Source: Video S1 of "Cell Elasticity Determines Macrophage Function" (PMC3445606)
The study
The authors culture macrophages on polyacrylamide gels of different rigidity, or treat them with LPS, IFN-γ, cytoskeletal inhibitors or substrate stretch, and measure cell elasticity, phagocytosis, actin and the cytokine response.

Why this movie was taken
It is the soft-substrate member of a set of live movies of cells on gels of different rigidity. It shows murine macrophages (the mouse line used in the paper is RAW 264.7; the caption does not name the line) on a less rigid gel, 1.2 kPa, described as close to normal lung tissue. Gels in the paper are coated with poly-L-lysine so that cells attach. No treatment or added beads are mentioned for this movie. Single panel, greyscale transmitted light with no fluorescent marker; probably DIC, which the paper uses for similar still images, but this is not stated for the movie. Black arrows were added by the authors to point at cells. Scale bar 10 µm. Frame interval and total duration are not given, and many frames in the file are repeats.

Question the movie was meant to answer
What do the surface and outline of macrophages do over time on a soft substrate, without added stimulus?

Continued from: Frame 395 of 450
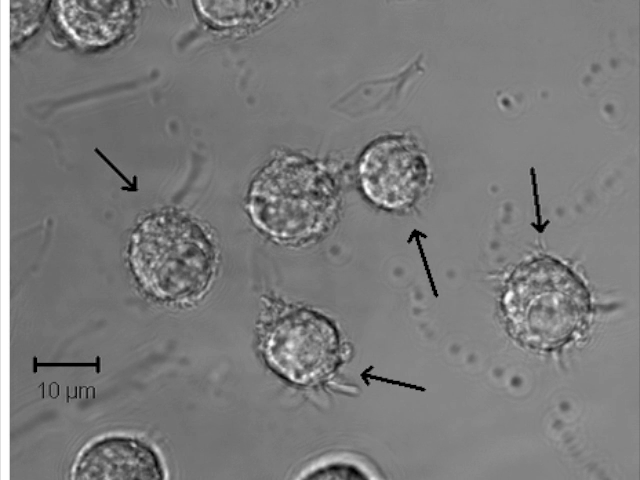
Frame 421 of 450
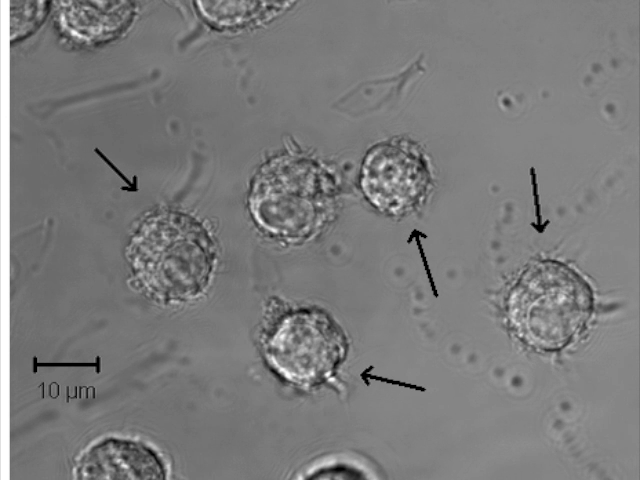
The lower arrowed macrophage takes back both of its recent flank protrusions. The clear lobe shrinks steadily where it stands until the margin is smooth, as expected if new cortex assembled beneath a bleb and myosin contracted it, though a curled ruffle could be withdrawn similarly. The paired process shortens to about 3 µm and bends onto a conical base, while the fine spikes beneath mostly disappear. At the opposite corner, the pointed tuft condenses into a blunt, granular knob.

The larger central cell first lifts a low pointed fold on its upper margin, which late on gives way to a straight, two-edged process about 2-3 µm long, probably as actin is rebuilt from a ruffle into bundles. Its nucleus becomes distinct, perhaps through a focus change. Its partner shifts just under 1 µm and turns bristly. For most of the interval little joins the two, then a thin sheet with a straight lower edge appears across the gap.

The leftmost cell grows small lobes. Footprints remain compact.

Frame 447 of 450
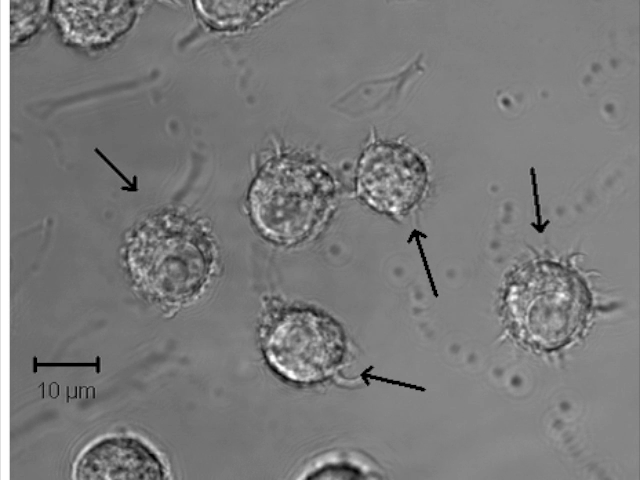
The lower arrowed macrophage turns its stubby flank process into a thin, curved veil. The paired process stays short and straight for most of the interval, then a clear, loop-edged sheet appears late, reaching about 3-4 µm from the flank as the body becomes more oval. Probably branched actin spreads membrane out from the base of the old bundle, making a ruffle, although its smooth, organelle-free look leaves a bleb possible. The granular tuft at the opposite corner persists.

The rightmost cell grows spikes gradually along its upper margin, some about 3 µm long and curved at the end, as expected for filopodia polymerising with free tips. The larger central cell's two-edged process collapses into a low fold, then separate spikes replace it, while its partner raises upper spikes and sharpens its lower corner. The thin sheet with its straight lower edge still tapers from the larger cell to the partner, probably membrane held between them.

Across the movie, these unstimulated cells on soft gel keep remodelling their surfaces, yet none visibly converts that activity into lasting spreading or sustained migration. Without matched stiffer-gel data, this cannot be assigned to softness alone.

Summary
These macrophages balance actin-driven protrusion against cortical tension, probably with limited firm adhesion. Throughout the movie they built and dismantled surface folds while their bodies stayed compact: outlined areas stayed near 184 µm² for the leftmost cell, 182 µm² for the lower and 219 µm² for the rightmost, and the leftmost drifted only about 1-1.5 µm relative to the gel. Times are frame numbers, because the interval is unknown; the 450 frames hold about 120 distinct images.

The larger central cell began elongated, withdrew a lower process by frame 46, grew a finger tuft at 69, absorbed it by 91, and was round by 215. It grew another lower process by 267, lost it by 290, and bulged toward its partner by 339. The lower arrowed cell moved its activity from lower spikes (215) to its flank (309) and ended with a curved veil (447). The lower-edge cell raised a crown of folds at 136 and lost it by 151. The rightmost cell shifted its spikes between lower (114) and upper (447) margins. Probably filopodia and ruffles account for most of this, with possible blebs. Neighbours acted largely independently, and no protrusion became lasting spread area.

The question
On this soft gel, unstimulated macrophages continually remodel their surfaces while their overall outlines stay compact and mostly rounded. Spikes, folds and lobes appear, change shape and withdraw, as frames 46-91, 267-290 and 395-447 show best. Frames 1, 114, 215, 309 and 447 together show that the cells neither flatten nor migrate far.

The movie answers the descriptive question clearly for these few cells. It answers only partly how the activity works or how fast it is: without a time scale, rates are unknown, and without labels, ruffles, filopodia and blebs cannot always be separated. The companion movie on a 76.8 kPa gel shows mostly elongated, spread cells, some over 40 µm long, with processes longer than 10 µm. Other work found bone marrow-derived macrophages on very compliant gels rounder and less spread, with more ruffles and folds (PMC8039395). Softness is therefore a likely contributor, but single fields whose cell history is not given cannot prove that it causes the compact shape.

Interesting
1. The lower arrowed cell repeatedly protrudes from one flank (frames 241-447). The bases lie up to about 7 µm apart, so this is a favoured side rather than one fixed spot. Retained actin nucleators or weakened cortex could make that side excitable; the cause is uncertain. Imaging F-actin, membrane and Arp2/3, then inhibiting Arp2/3 or formins, would test this and separate ruffles from blebs.

2. The central pair separate and rejoin: a bright thread crosses the gap at 215, little joins them around 399-414, and a thin straight-edged sheet spans it at 421-447. These could be membrane tethers, interlocked filopodia or a remnant of division. The beaded look at 241-395 is less reliable, because a dark spot there moves with the gel, not the cells. Membrane labelling in three dimensions, midbody staining and laser cutting would test the link.

3. The dark rod beside the rightmost cell is probably not its process. It keeps its shape and its place on the gel to within about 0.15 µm, like rods lying away from any cell, while the cell's own spikes turn over. It may be a gel feature or material left by a cell, and confidence in either origin is low; membrane dye, detaching the cell and imaging cell-free gel would distinguish them.

